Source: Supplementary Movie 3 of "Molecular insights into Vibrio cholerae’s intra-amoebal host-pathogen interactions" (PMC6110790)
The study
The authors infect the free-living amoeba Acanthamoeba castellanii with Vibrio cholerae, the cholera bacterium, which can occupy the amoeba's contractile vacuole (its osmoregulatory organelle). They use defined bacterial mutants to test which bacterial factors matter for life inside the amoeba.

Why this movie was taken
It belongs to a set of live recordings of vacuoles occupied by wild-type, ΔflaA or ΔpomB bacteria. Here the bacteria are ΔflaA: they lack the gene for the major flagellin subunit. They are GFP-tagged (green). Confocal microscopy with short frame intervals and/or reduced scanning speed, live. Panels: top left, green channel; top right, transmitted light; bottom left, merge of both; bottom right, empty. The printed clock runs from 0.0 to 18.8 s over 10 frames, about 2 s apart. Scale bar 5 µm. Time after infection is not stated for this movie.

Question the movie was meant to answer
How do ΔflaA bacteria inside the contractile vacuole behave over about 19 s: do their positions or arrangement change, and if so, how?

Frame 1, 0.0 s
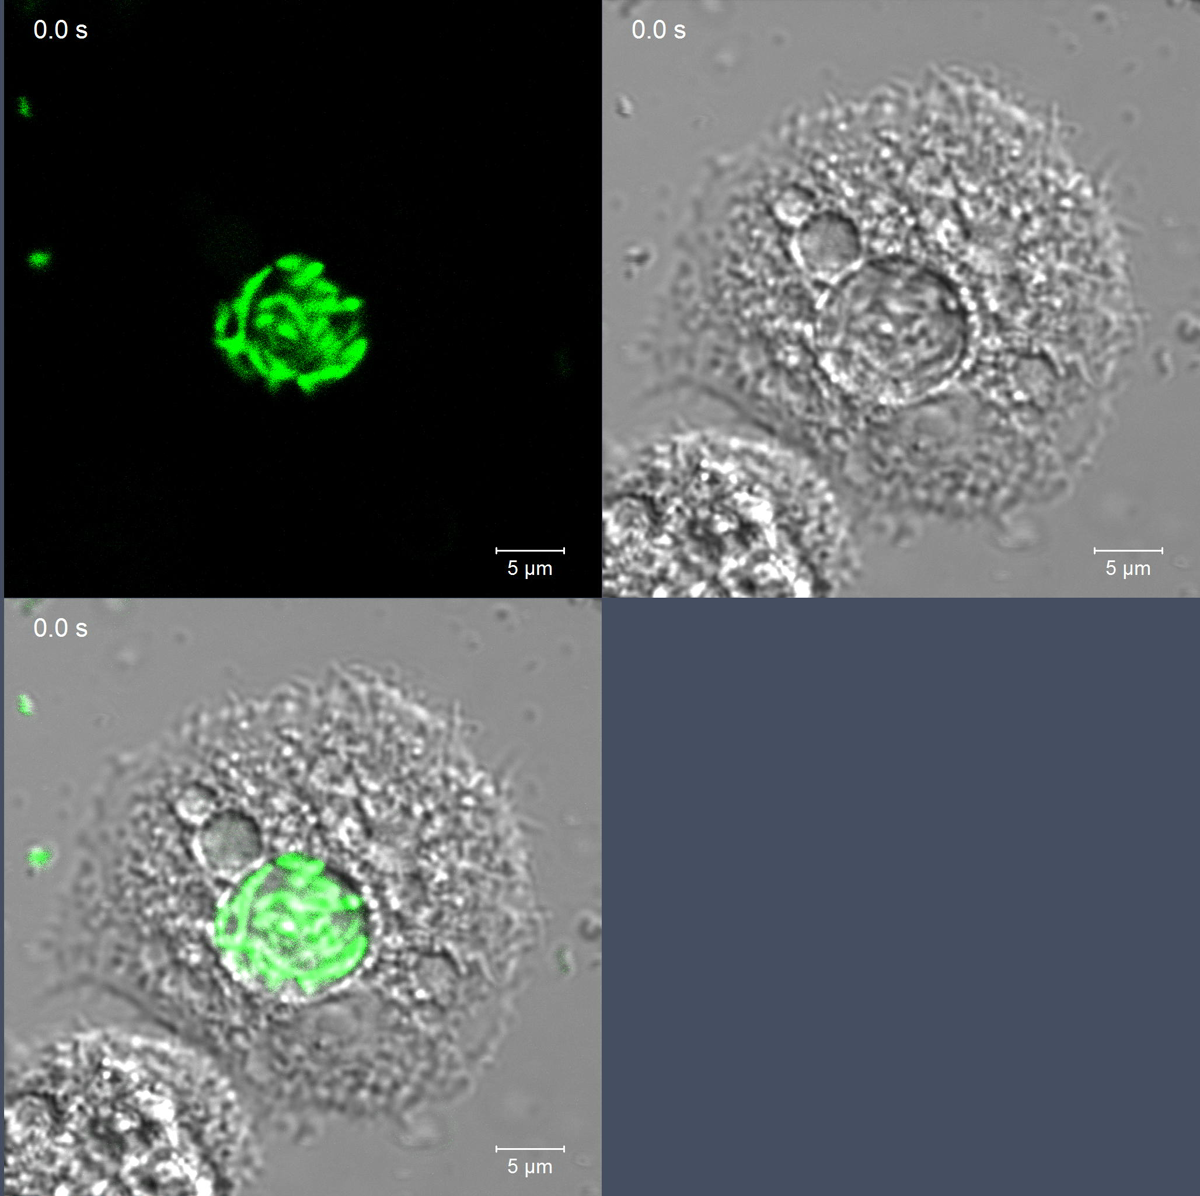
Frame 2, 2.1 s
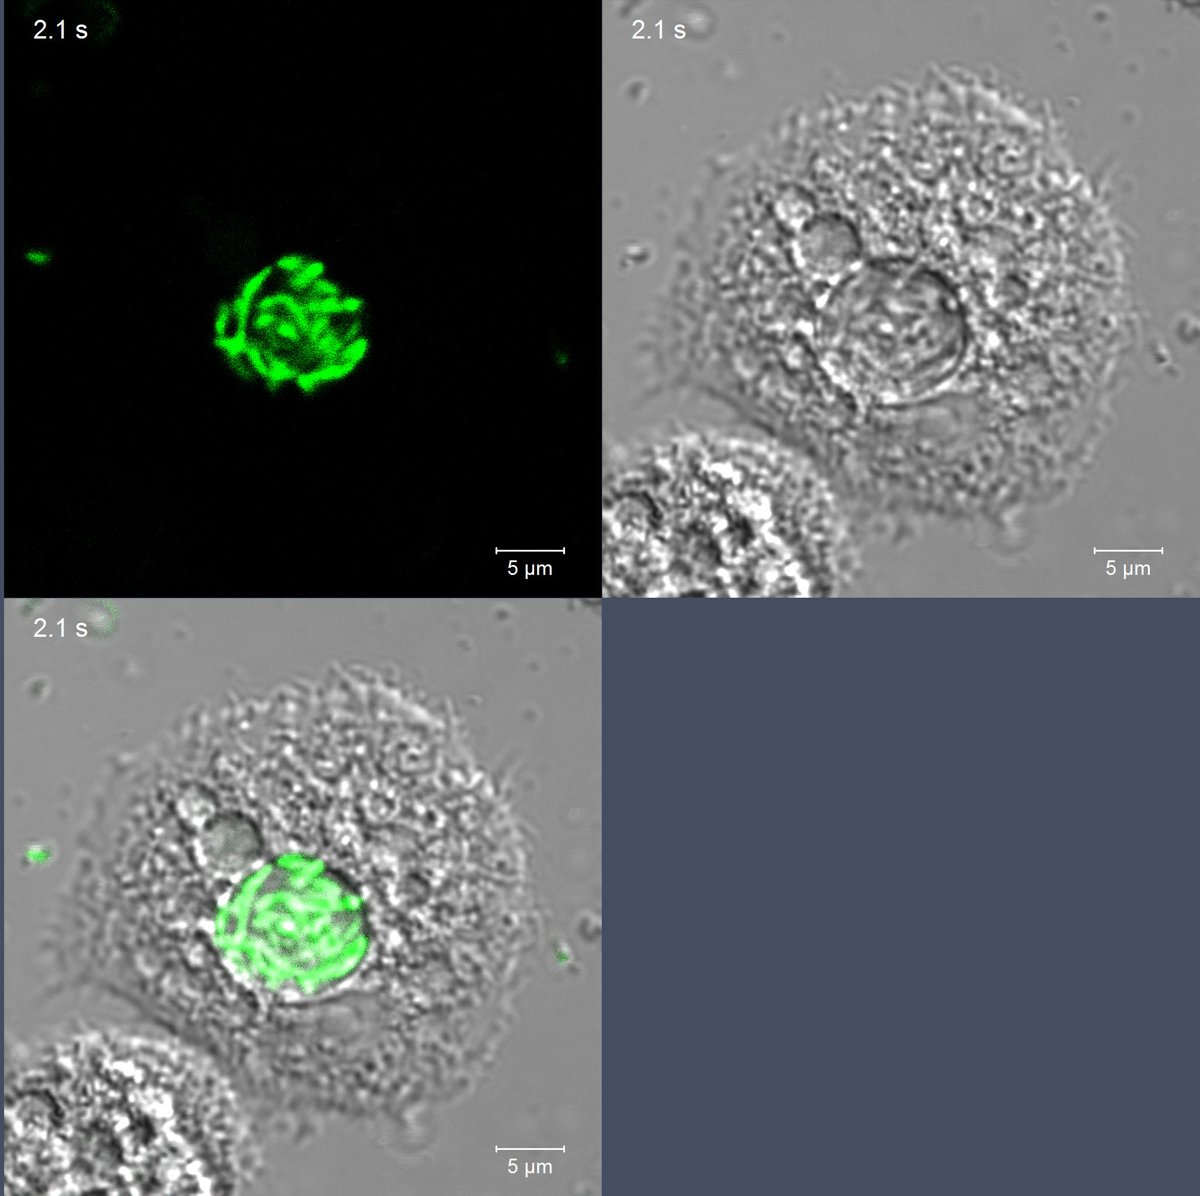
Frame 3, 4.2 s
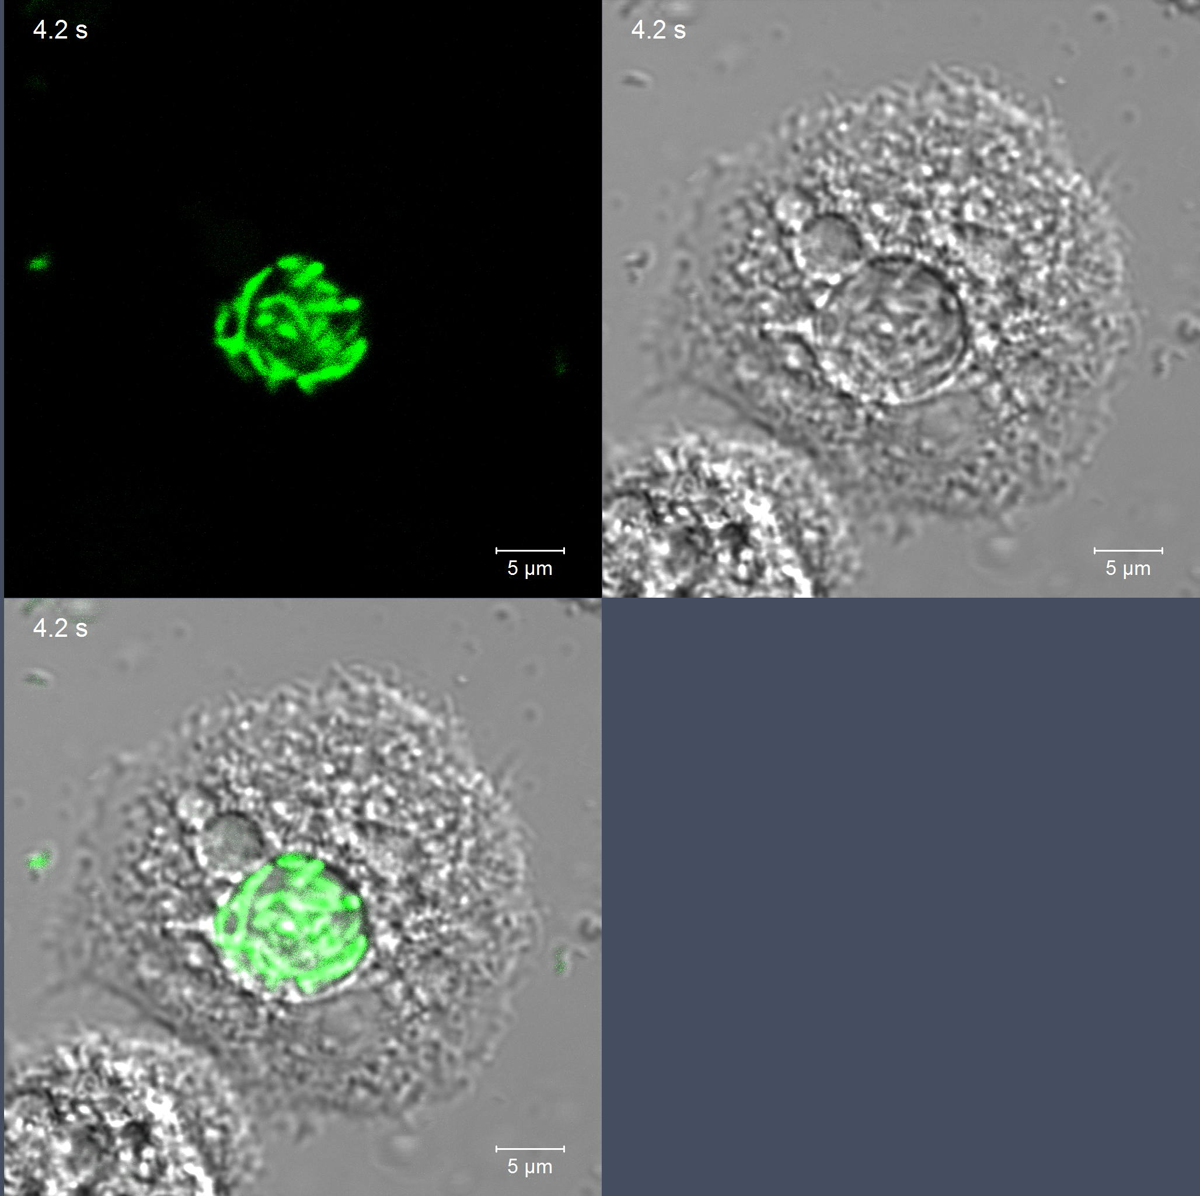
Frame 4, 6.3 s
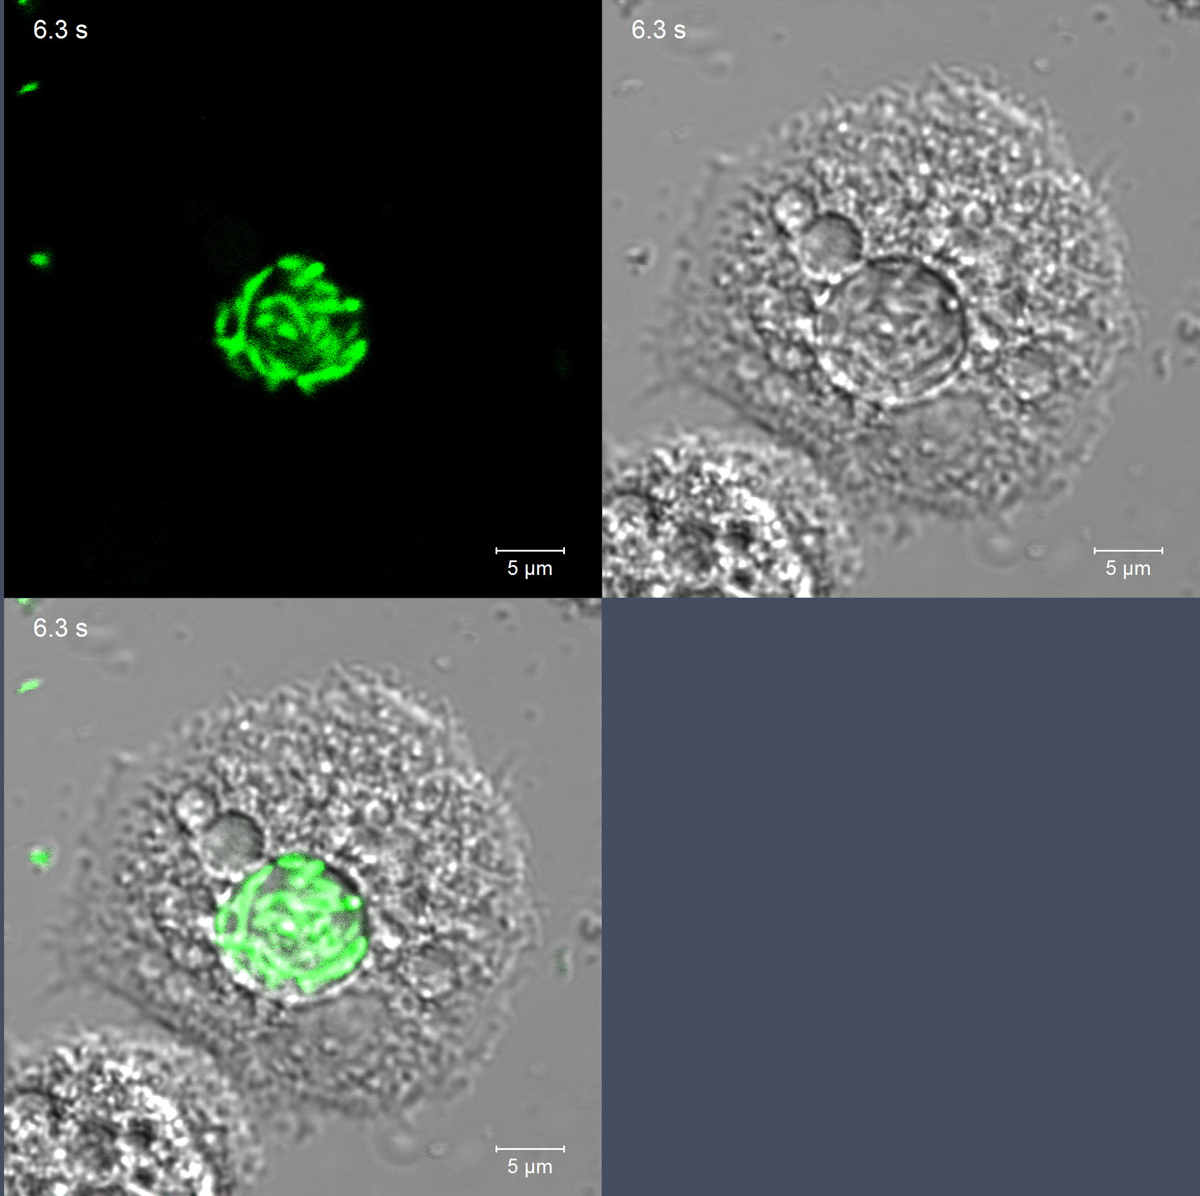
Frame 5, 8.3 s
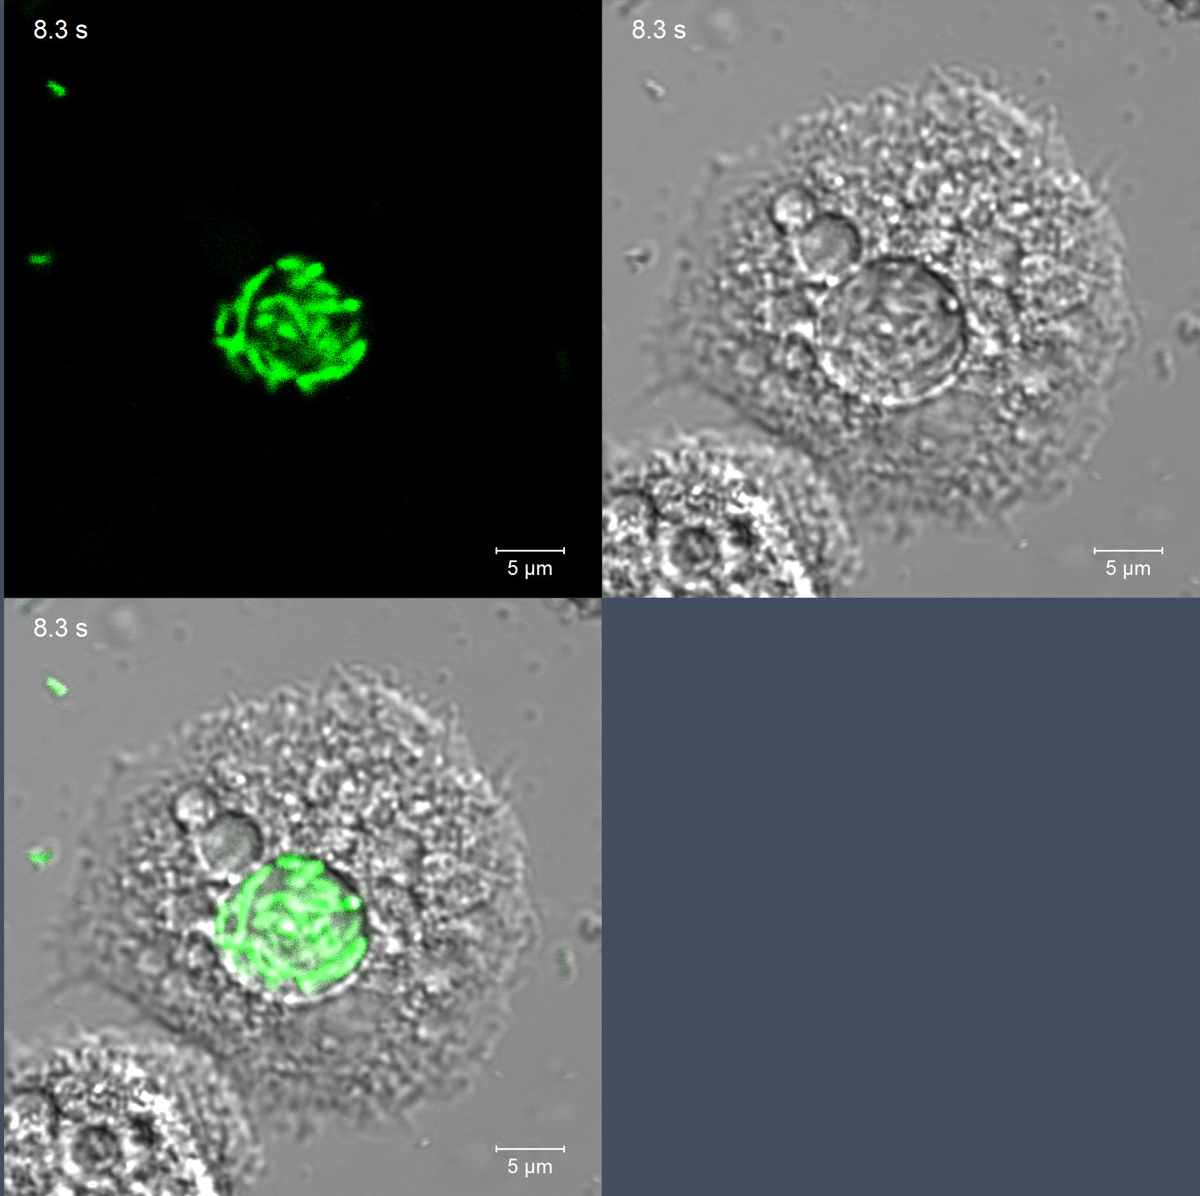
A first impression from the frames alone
Vacuolar ΔflaA bacteria lack even passive Brownian turning and shift only as one block with their vacuole. Frames: margin rods, the loop-like group and resolvable interior rods keep position and angle in all ten frames; the largest shift noted is about 0.15 µm and is mostly shared with the vacuole. Established: losing the flagellum removes swimming but not thermal motion, and a free micrometre-scale rod in water should turn and drift visibly between frames 2 s apart. Inference: the vacuole contents behave like a soft solid (gel, adhesive aggregate or jammed pack), so loss of propulsion alone does not explain the stillness. Cells lacking flagellin might make extra matrix, but this movie does not show that. The background does not say that the lumen immobilises non-swimmers.

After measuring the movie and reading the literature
Non-swimming cholera bacteria held still in one vacuole
In the one amoeba filmed, cholera bacteria without a flagellum stayed fixed inside a vacuole for 19 seconds while a loose cell of the same strain nearby drifted and turned, so losing the ability to swim does not by itself explain the stillness; what held them was not tested.

No test of cause could be run: the movies contain no matrix stain, matrix-deficient mutant, bead control or faster imaging. What can be said is about motion, in one ΔflaA vacuole.

There, the bacteria do not merely fail to swim; they hardly move at all. After removing a common shift of at most 0.09 µm, the last frame still correlates 0.98 with the first, and 85 of 85 local patches stay above 0.96. Imposed moves of 0.15-0.3 µm or turns of 20° are detected. The cytoplasm outside changes almost completely, so the movie is live. One crowded blob varied by 18° in fitted angle, which I treat as unreliable.

The same frames hold a passive control. One of two tracked ΔflaA rods in the medium steps 1.5 µm rms and turns by a median of 48°, close to calculated Brownian motion; the other appears attached. Flagellum loss therefore leaves thermal motion intact outside, and lost propulsion alone cannot explain the stillness inside. The first reader's physical argument holds for this vacuole.

The one wild-type vacuole rearranges within 2 s. The one ΔpomB vacuole, also of non-swimmers, is mixed: a static left part and a mobile right-hand group. Age and packing are unmatched, so this is not evidence of a strain difference.

Cohesion and jamming both predict a soft solid. The mixed-infection amoeba, after its vacuole ruptures, offers a partial test. For the last ten minutes the ΔflaA mass is fixed while many wild-type cells leave, which leans towards cohesion. Three measurements temper this: the mass is not fixed through rupture (first-last 0.03), residual wild-type cells are also fairly fixed later (0.87), and the green area more than doubles over 2.6 h. Cytosol caging and matrix from the wild type remain possible. I put cohesion at about 50% and jamming at about 35%.

The source calls both mutants 'more static' and ΔflaA retained, and credits lost motility (Fig. 6); its rebuttal mentions matrix-embedded bacteria in late vacuoles. Supplementary Information was not opened because calls ran out. The nearest mechanism paper, PMC7098655, shows that deleting flaA raises c-di-GMP and matrix genes in culture while deleting pomB in wild type changes little. That fits the full and partial arrest, but with one vacuole each it remains a suggestion.

Verdict: the stillness is real and partly reported; the absence of passive motion is the new detail, its cause untested.

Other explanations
1. Jamming by close packing (about 35% as main cause). For: rods line the wall and fill the section; source estimates 194±60 bacteria in one 20 h WT vacuole and calls them densely packed. Against: dark gaps beside motionless rods, though these may hold out-of-focus or dim cells; the mass remains together after rupture, with the caveats above.
2. Viscous or gelled host lumen without adhesion (about 10%). Against: WT moves fast in its vacuole, and in the ΔpomB vacuole a mobile region (0.82 at lag 1, 0.47 at 18.8 s) lies beside a static one (0.99, 0.88). But each is one other vacuole of unknown age.
3. Artefact (<5%): repeated frames and an insensitive measure are excluded; fast jitter below about 0.05 µm averaged by slow scanning is not.
4. Loss of propulsion alone in watery lumen: not compatible with the free-rod control in this vacuole.

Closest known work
PMC6110790 (source, opened by passages): same vacuole, 'more static' and retention reported, explained by motility; no passive control.
PMC7098655 (opened by passages) is the nearest for mechanism: deleting flaA raises c-di-GMP 5- to 9-fold, vps expression and corrugation; pomA/pomB deletion in wild type changes little. Culture only; no amoeba, no single-cell motion.
PMC5569112 (opened by passages): matrix osmotic swelling, speculated to explain amoebal vacuole escape.
Van der Henst 2016 ISME J: not found in the search; known through checks. Watnick 2001 and Lauriano 2004: cited in PMC7098655, not opened. PMC11695861: abstract only.
Left as new: absence even of passive motion in one ΔflaA vacuole against a free rod of the same strain, and partial fluidity in one ΔpomB vacuole.

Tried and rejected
Frame repetition and metric blindness rejected. Bleaching: summed green falls about 5% after frame 1, then flat; saturation 8-10% of bright pixels. Radial rim tracking too noisy to prove motion with the membrane. The claim that the ΔflaA mass is rigid throughout is rejected: Movie 6 first-last correlation is 0.03. The claim that only ΔflaA is retained after rupture is also rejected: residual WT keeps 0.87 in Movie 7. A check failed on a software argument and was rerun as a check.

